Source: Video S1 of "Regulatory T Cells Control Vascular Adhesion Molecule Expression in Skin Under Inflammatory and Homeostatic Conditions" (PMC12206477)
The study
The authors use a two-challenge contact hypersensitivity model. Mice are sensitised to the hapten oxazolone on the back, then challenged with it twice, 48 h apart, on the same area of flank skin. They ask whether Tregs affect the endothelium of the skin's small vessels.

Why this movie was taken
It is part of the live imaging of Tregs in inflamed skin. Flank skin of an anaesthetised Foxp3-GFP reporter mouse is filmed by multiphoton intravital microscopy 4 h after the second challenge. Green: Tregs (GFP). Red: microvasculature, labelled by intravenous AF680-albumin. Yellow structures: hairs. Single panel, shown as a 3D view that rotates during the video, so some apparent shifts come from the changing viewpoint. By the methods, stacks have 2 µm z-steps to 100-150 µm depth, one every 60 s. The printed clock runs from 0 to 29 min. Scale bar 70 µm.

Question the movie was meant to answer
Where are the Tregs relative to the microvasculature, and how do they behave over time?

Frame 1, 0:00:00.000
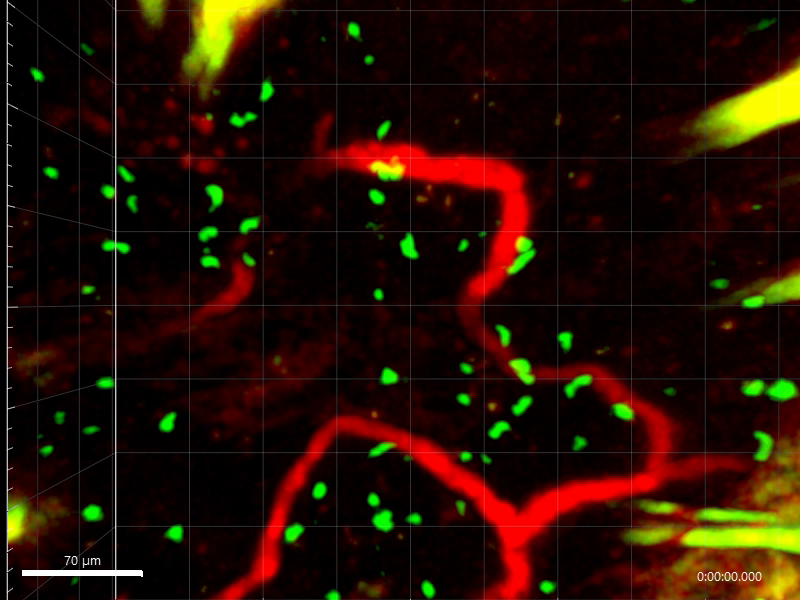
Foxp3-GFP marks regulatory T cells in the dermis of allergically inflamed skin, and circulating AF680-albumin fills the lumens of the small vessels supplying it. In other contact hypersensitivity work, hapten challenge reactivates sensitised effector T cells, and the activated endothelium, chiefly of post-capillary venules, becomes leakier and captures leukocytes. Tregs restrain this response through cytokines, adenosine and direct contact with other cells. The experiment asks whether the endothelium is also among their targets, so it matters where Tregs sit and whether they stay by vessels or only pass them.

Four hours after the second challenge, the skin already holds dozens of Tregs. Most lie in the interstitium between vessels, while a subset lies along or over the branching microvessels, including several on the curved segment in the close-up. Some are rounded, others elongated or bent, as expected of T cells crawling through matrix, though one frame cannot show movement. Overlap with a vessel could mean wall contact, a position inside the lumen, or simply a different depth in this projection.

The vessels, roughly 10–15 µm wide, are probably capillaries and venules. Albumin remains concentrated within them, with only faint haze and scattered spots outside, so this frame shows no gross leak, but it cannot measure permeability.

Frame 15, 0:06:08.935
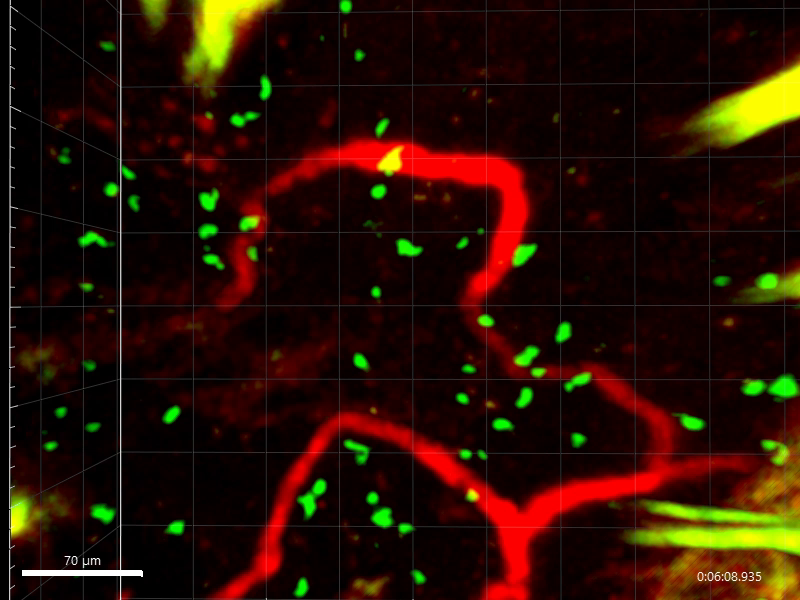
The Tregs are patrolling this skin unevenly: some hold position while others crawl. The group on the wide upper vessel changes shape but does not leave over six minutes, and the pair at its downstream bend also stays. Such persistence argues against cells simply carried in flow, though adhesion inside the lumen and contact from outside both remain possible.

Elsewhere, one Treg elongates over the thinner branch, then passes beyond it, covering roughly 40 µm at about 7 µm/min. Another, in the interstitium, pauses before moving nearly 20 µm, and one beside the lower vessel shifts to overlap it. This stop-and-go crawling probably reflects actin-driven scanning of matrix and neighbouring cells.

Albumin fills a segment joining the upper and left vessels within about a minute and stays there, so two Tregs that seemed interstitial now overlap a vessel in projection. Overlap does not show contact: the authors' 3D version of this movie (Video S2) colours these two as more than 10 µm from a vessel, although a vessel this dim may not have been counted. Flow may have resumed in the segment, but the left vessel's distal continuation fades, so a small shift in tissue depth is also plausible. The faint haze between vessels rises by roughly a quarter while the lumens change less, perhaps the start of slow, diffuse albumin leak.

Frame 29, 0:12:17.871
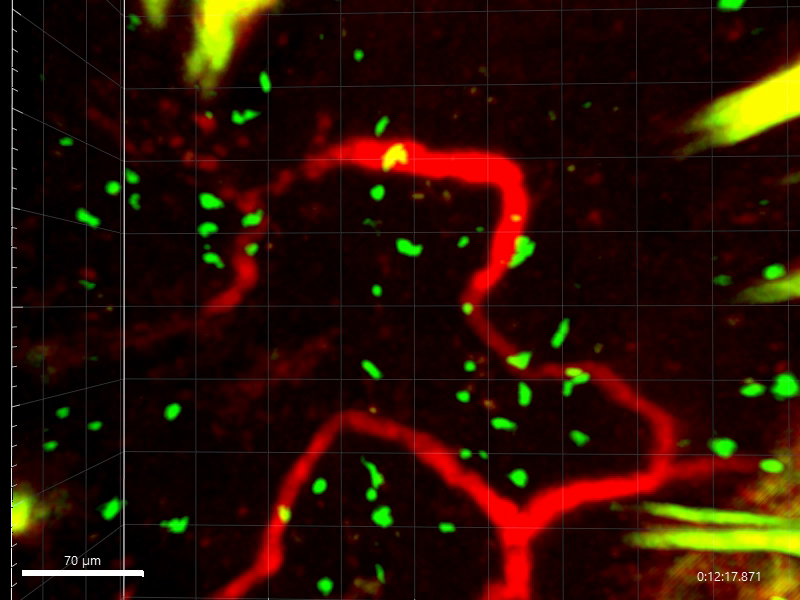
Some Tregs here treat vessels as surfaces to arrive at, follow and leave. The cell overlapping the lower vessel holds for about two minutes, reaches its edge, then moves into the interstitium near the junction, roughly 30 µm in all. Because it had approached from the tissue on the opposite side, crawling across the outer wall explains this better than extravasation, though depth is unresolved. Another Treg leaves its partner, reaches the left limb of the lower vessel within about a minute and then only creeps along it, perhaps slowed by adhesion to the wall or its pericytes.

Along the thin branch, at least in projection, one Treg travels about 20 µm and stops against another; a second follows the vessel's outline toward the bend. The authors' 3D distance colouring (Video S2) places these thin-branch cells mostly more than 10 µm from a vessel, so they may be crawling through tissue beside it. The cells on the wide vessel keep reshaping in place, suggesting active retention. In the interstitium, one Treg stretches a long process toward a neighbour, probably squeezing through matrix.

Albumin shows no focal leak around these contacts, but the diffuse haze between vessels rises by about another fifth without matching brightening of the lumens, as slow leak into the interstitium would produce; a depth drift remains possible.

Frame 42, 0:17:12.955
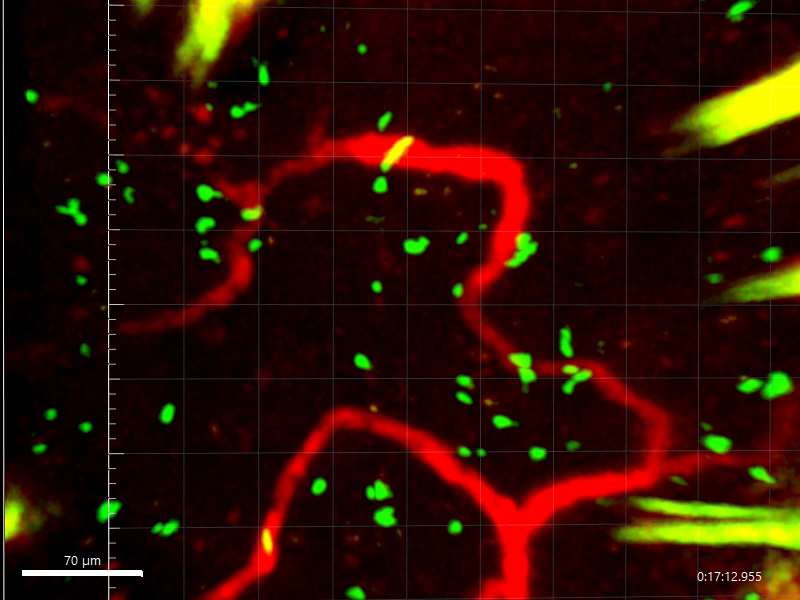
Some Tregs keep exchanging between the vessel wall and the tissue, and the longest-held contacts are clearly active. On the lower left vessel, a Treg creeps about 18 µm along the vessel, averaging nearly 4 µm/min, and finally stretches along its axis without leaving its outline. That is slower than the earlier interstitial runs and far slower than blood flow, so it is probably adhesive crawling, though which side of the endothelium remains unclear.

On the wide vessel, the compact Treg signal stretches into a rod slanting across the vessel. One end projects past the albumin-filled lumen, which favours draping over the outer wall.

Beside the thin branch, a Treg waits about three minutes, then advances roughly 10 µm to touch one that overlaps the vessel in projection but that the authors' 3D colouring (Video S2) places more than 10 µm away; this is probably a Treg–Treg encounter in tissue. Others move off: the cell near the junction goes nearly 20 µm farther into tissue, and one at the bend slips off the vessel's edge. The interstitial Treg with the long process rounds up beside its neighbour, consistent with rear retraction after a stretch.

The diffuse albumin haze between vessels grows by about a third with no focal source, while the lumens brighten much less, so albumin is probably accumulating slowly in the interstitium.

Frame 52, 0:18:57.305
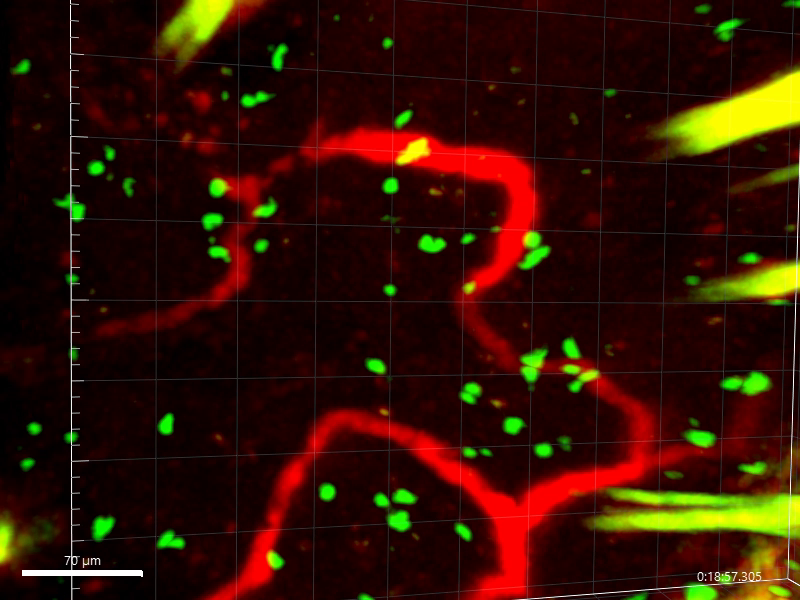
The Tregs rework their shapes and contacts within about a minute. On the lower left vessel, the stretched Treg rounds up and moves roughly 6–7 µm along the wall, ending partly outside the albumin-filled lumen. Its earlier course within the vessel outline left its side of the wall unclear; the new position favours the outer surface, although a cell leaving the lumen could look similar without depth information.

On the wide vessel, the slanting Treg rod contracts into an irregular mass lying mostly within the vessel outline, probably through retraction of its protrusions. A small Treg at the narrowing past the bend shifts from the edge to overlap the vessel. Along the thin branch, two overlapping Tregs merge into one broad, flared profile, while their neighbours stay close. In the interstitium, two touching Tregs separate, so these contacts can be brief.

The Tregs around the left vessel do not crawl, yet as the view turns they slide several micrometres past its lumen, the pair that overlapped it toward its far side and the column beside it toward it. They therefore lie at a different depth from this vessel, and their overlap with it is not contact.

Albumin shows no focal leak, and its diffuse haze is only slightly higher.

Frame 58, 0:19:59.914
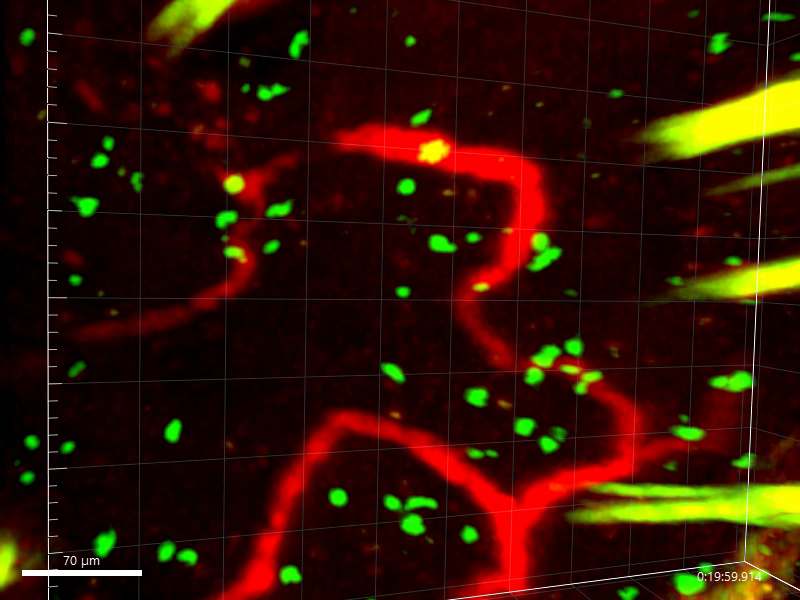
Treg contact with a vessel is released at one site while cells elsewhere only reshape. On the lower left vessel, the Treg that had been creeping along the wall now lies just clear of the albumin-filled lumen after a single step of about 7 µm. It has probably left across the outer surface, although exit from the lumen is not excluded without depth information.

On the wide vessel, the Treg signal draws into a compact, lobed mass at the same site, so the cells reshape without releasing their position. Along the thin branch, the flared profile resolves into an oblique Treg and a rounder one below it. In the interstitium, one rounded Treg stretches into an arc, and a two-lobed signal separates into two cells.

The column of Tregs beside the left vessel starts to overlap it, but it does so while the view turns on a single time point. These cells are not arriving; they lie at another depth.

Albumin fades again in the segment joining the upper and left vessels, consistent with intermittent perfusion or a depth shift. There is no focal leak, and the diffuse haze between vessels edges up only slightly.

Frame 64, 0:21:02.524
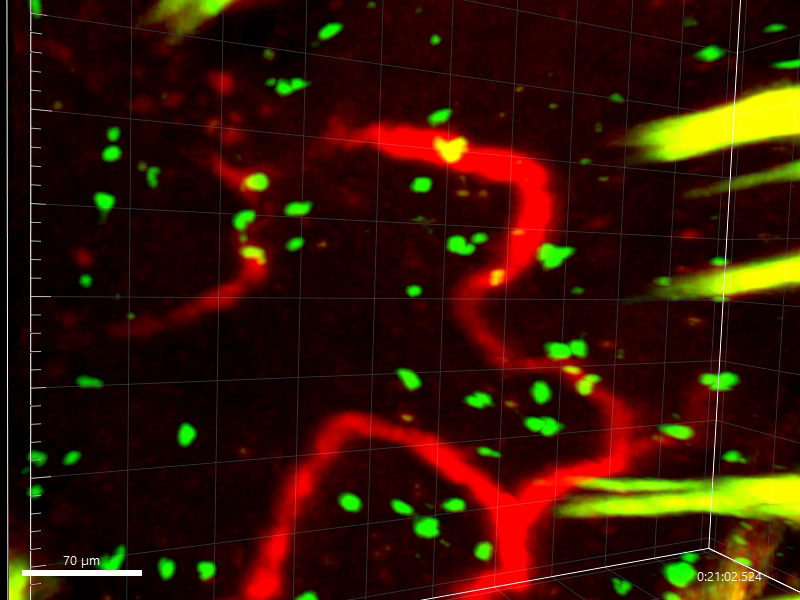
The Tregs again show retention and movement side by side. Along the thin branch, the rounder Treg stretches a process away from the vessel's outline, then its body follows about 10 µm into the interstitium within a minute. This sequence fits protrusion followed by rear retraction. Its oblique former partner instead closes on a neighbour. At the wide bend, the rounded Treg loses its overlap with the lumen and gathers against its partner just outside. The Treg mass on the wide vessel reshapes but holds its site.

Between vessels, the arc-shaped Treg advances roughly 10–12 µm and becomes compact, while other Tregs cluster, probably making brief contacts.

Tregs around the left vessel, and the chain along the thin branch, keep sliding past the lumens whenever the view turns within one stack, so they sit nearer or deeper than these vessels and not on them. The bend pair moves with the bend, so its apposition to that wall is more credible.

Albumin returns to the segment joining the upper and left vessels, then fades within the minute as part of the thin branch becomes clearer. These opposite changes favour a small tissue-depth shift over intermittent perfusion, without excluding it. I see no focal leak, but the diffuse haze rises slightly again.

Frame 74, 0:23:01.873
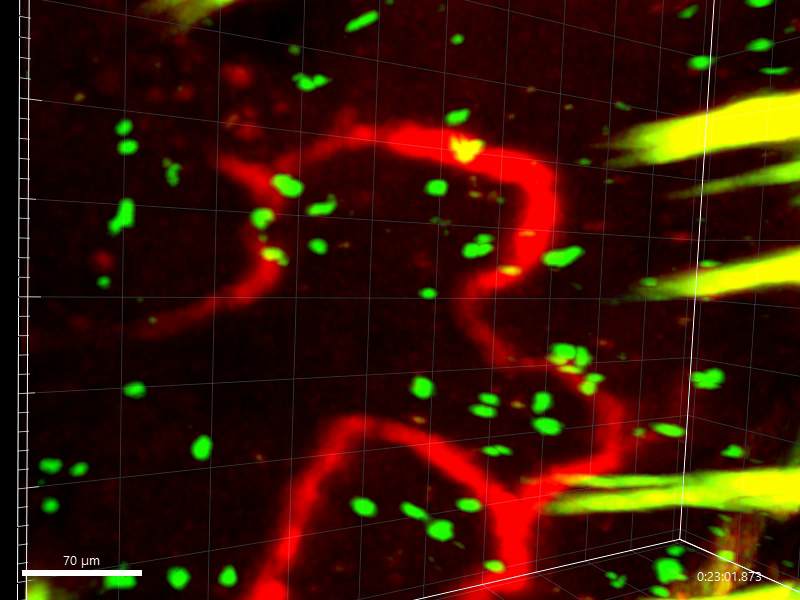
The Tregs beside the left vessel mostly hold position in the tissue while others crawl. Three of them now appear strung along its curve, but they and the pair beyond it move together past the lumen as the view turns, keeping nearly the same spacing. They therefore lie at a different depth, by something like 20 µm, and the alignment is not evidence of vessel contact. Albumin meanwhile fills the faint upper limb, closes the gap between these cells and rejoins the wide vessel. The uppermost Treg stretches obliquely by its own movement, and its GFP profile enlarges as albumin returns, so a depth shift is likely, although renewed perfusion remains possible.

On the wide vessel, the Treg mass holds. The pair at the bend draws out into one elongated profile beside the wall, and the Treg at the narrowing flattens.

In the interstitium, one Treg extends into a dumbbell and its bulk follows about 12 µm, again front-first crawling. Another, still for most of the interval, shifts about 15 µm between successive stacks and rounds up. A Treg beside the lower stem comes to overlap its edge, but the turning view contributes part of that approach. I see no focal leak, yet the diffuse albumin haze between vessels is about a tenth higher, fitting slow leak into tissue.

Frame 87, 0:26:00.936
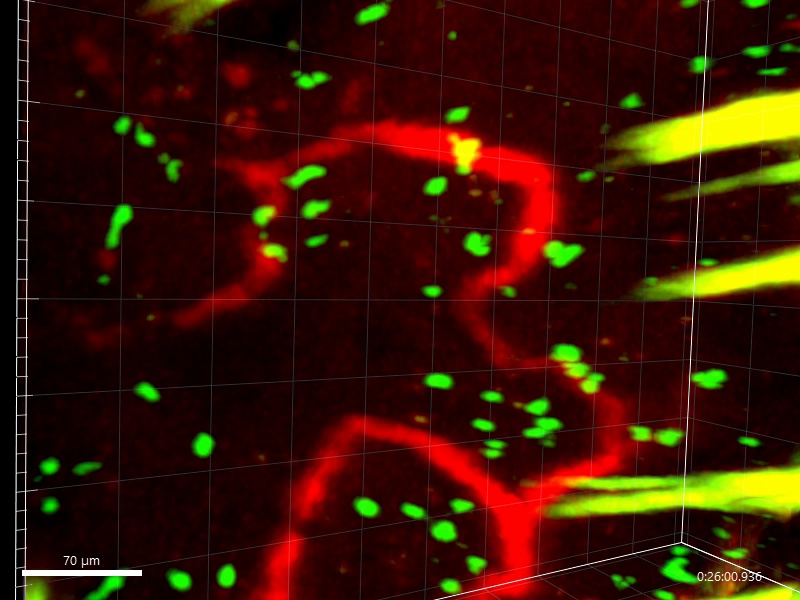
Some Tregs leave vessel outlines while the most persistent contact holds. At the narrowing past the bend, the flattened Treg rounds up, slides to the edge of the albumin-filled lumen, then clears it, about 12 µm in three minutes. Its GFP dims as it goes, so it may also be changing depth. Beside the left vessel's branch point, the uppermost Treg stretches along its path and crawls roughly 10 µm through tissue; the view is nearly still now, so this movement is its own, although it was never shown to touch the wall. The Treg that had just overlapped the lower stem backs off by a similar distance, so that contact was brief or only projected.

On the wide vessel, the Treg mass elongates across the wall and pushes a tip beyond the lumen, again favouring attachment to the outer surface. Along the thin branch, the cluster thins into a chain that parallels the vessel in projection.

In the interstitium, one Treg extends a process and its body follows about 10 µm, while a nearby pair separates. Albumin weakens in the left vessel, probably another depth shift. No vessel shows a focal leak, but the diffuse haze rises by nearly a fifth in three minutes, so albumin is probably still seeping into the interstitium.

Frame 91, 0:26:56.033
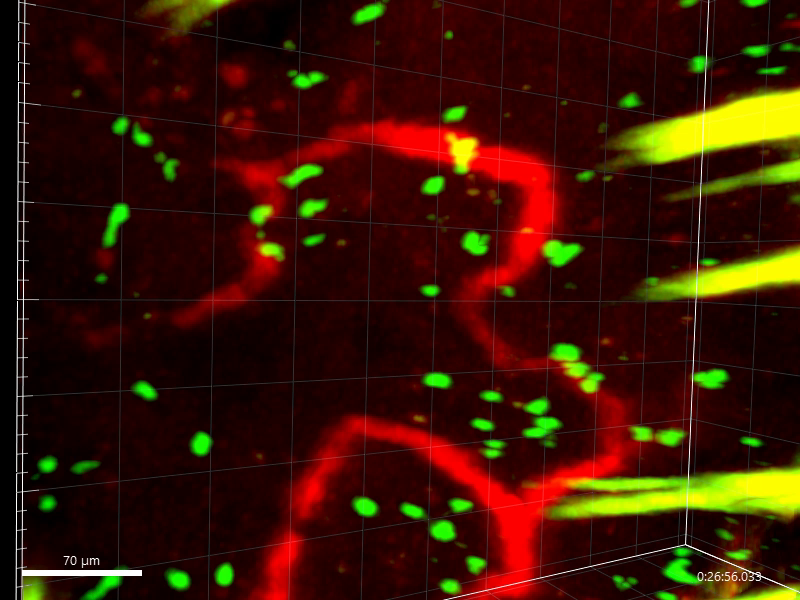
The Tregs and vessels show no resolvable change over this 55 s. Each Treg keeps its shape and its neighbours. The mass on the wide vessel still has a tip beyond the albumin-filled lumen, the two Tregs projected over the left vessel stay at their places, and the chain beside the thin branch is intact. Even the long, bent interstitial Treg, whose shape suggests crawling, neither extends nor retracts.

Such uniform stillness, after individual cells had reshaped or moved about 10 µm within a minute, is unlikely to mean that every Treg paused together. With one stack recorded per minute, this is more probably a single time point seen as the view turns, which also explains the slight, coordinated shifts. The interval therefore adds nothing on contact duration or speed. Albumin is equally unchanged: the left vessel is still faint and the haze between vessels has stopped rising, as it must within one stack, so this minute says nothing about perfusion or leak.

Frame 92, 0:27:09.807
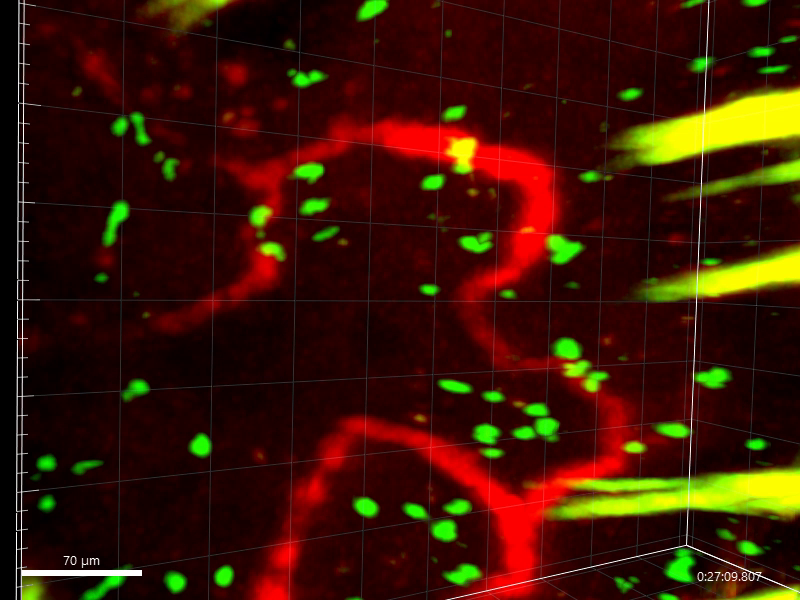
The Tregs are moving again, and many change at once, which supports the view that the previous stillness was a single time point. The steps are about 10 µm; spread over only 14 s they would exceed 40 µm/min, too fast for T cell crawling, so they probably represent the roughly one-minute gap between stacks.

Beside the thin branch, two neighbouring Tregs part: one moves about 9 µm to overlap the vessel edge, a contact that the authors' 3D colouring (Video S2) supports by setting it apart from the cells placed more than 10 µm from vessels, while the other stays in tissue. Above the lower vessel's arch, an interstitial Treg stretches and advances about 10 µm. In the nearby cluster, one touching pair separates and another two merge into one profile, so Treg–Treg contacts remain brief.

The mass on the wide vessel holds, so retention persists there through this turnover. The two Tregs projected over the left vessel and the chain beside the thin branch also hold position, though at other depths than those vessels. Albumin shows no focal leak; the diffuse haze is marginally higher, in step with the new stack.

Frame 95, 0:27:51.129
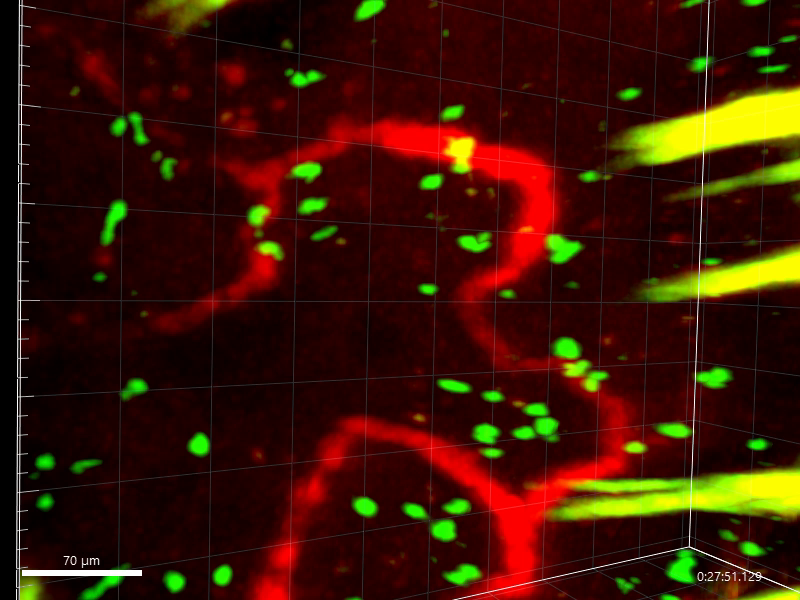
The Tregs and vessels show no resolvable change over these 41 s. The two Tregs projected over the left vessel keep their outlines, the lower one still curving past the edge of the albumin-filled lumen, and the mass on the wide vessel and the chain beside the thin branch are unaltered. Even the elongated and bent interstitial Tregs, whose shapes suggest crawling, neither extend nor retract, and the only displacement is the slight, shared shift of the turning view.

A burst of simultaneous steps followed by complete stillness strengthens the reading that one stack is being held until the next, rather than that the Tregs pause in synchrony. The hold therefore cannot show whether the Treg that had just reached the thin branch's edge is attached there or only overlaps it in projection. Albumin is also unchanged, so this interval provides no independent evidence about leak or perfusion.

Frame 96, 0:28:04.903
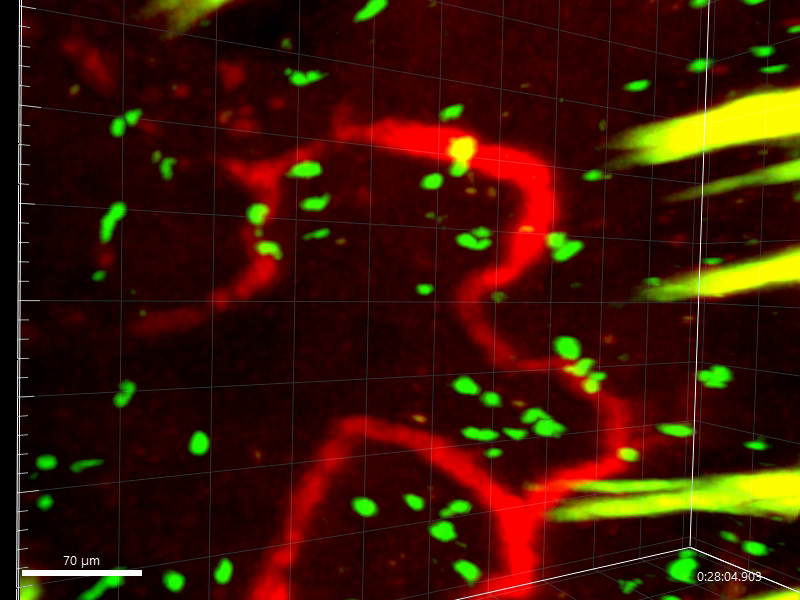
The Tregs keep crawling while their firmest vessel contacts persist. The Treg that had reached the thin branch's edge now shifts about 5 µm and overlaps the lumen more fully. Staying through another stack makes true wall contact more likely than chance overlap. The mass on the wide vessel draws in but keeps its site, and the two Tregs projected over the left vessel stay where they are in the tissue. The Treg that left the narrowing dims further, probably by changing depth.

In the interstitial cluster, one elongated Treg advances about 8 µm and rounds up beside a neighbour, while a rounded one stretches to about 22 µm, either extending or resolving into two overlapping cells. Another tapers and leaves its partner. On the far left, the bent Treg shortens toward its companion, consistent with rear retraction.

These simultaneous steps again follow a hold, so they probably span about a minute. Albumin weakens in the left vessel's connections. There is no focal leak, but the diffuse haze between vessels takes another small step up.

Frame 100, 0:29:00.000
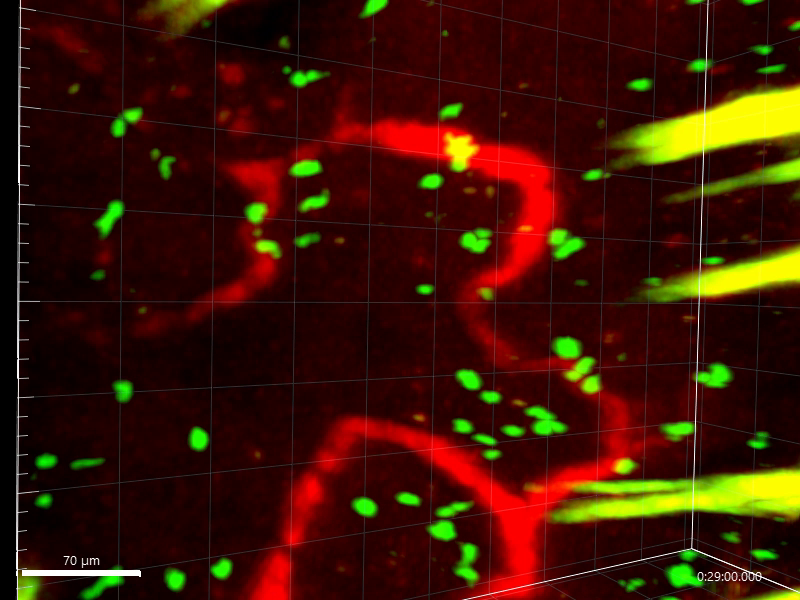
The Tregs end the recording as they began, with a few holding vessel contacts and most in the tissue between vessels. The Treg that recently reached the thin branch slides about 7 µm along it and flattens, still overlapping the lumen, so real wall contact is now more likely. The dim Treg beside the narrowing, probably the one that had left, brightens and shifts about 8 µm back over the vessel edge, so departure seems reversible. The mass on the wide vessel sprouts several lobes without leaving. The two Tregs projected over the left vessel hold position at another depth, and the chain beside the thin branch only rearranges.

In the interstitial cluster, the 22 µm profile splits into two Tregs, so it was probably overlapping cells, not one stretching. Nearby Tregs elongate as they crawl.

Albumin brightens unevenly in the lower vessel's left limb but fades in part of the thin branch, again fitting a depth shift. No vessel leaks focally, but over 29 minutes the haze between vessels has risen more than threefold while the lumens stayed much steadier, so albumin has probably been escaping slowly and diffusely. Over the same time some Tregs stay by vessels while others visit them or patrol tissue; nothing here links the haze to the Tregs, so their effect on endothelium is not shown.

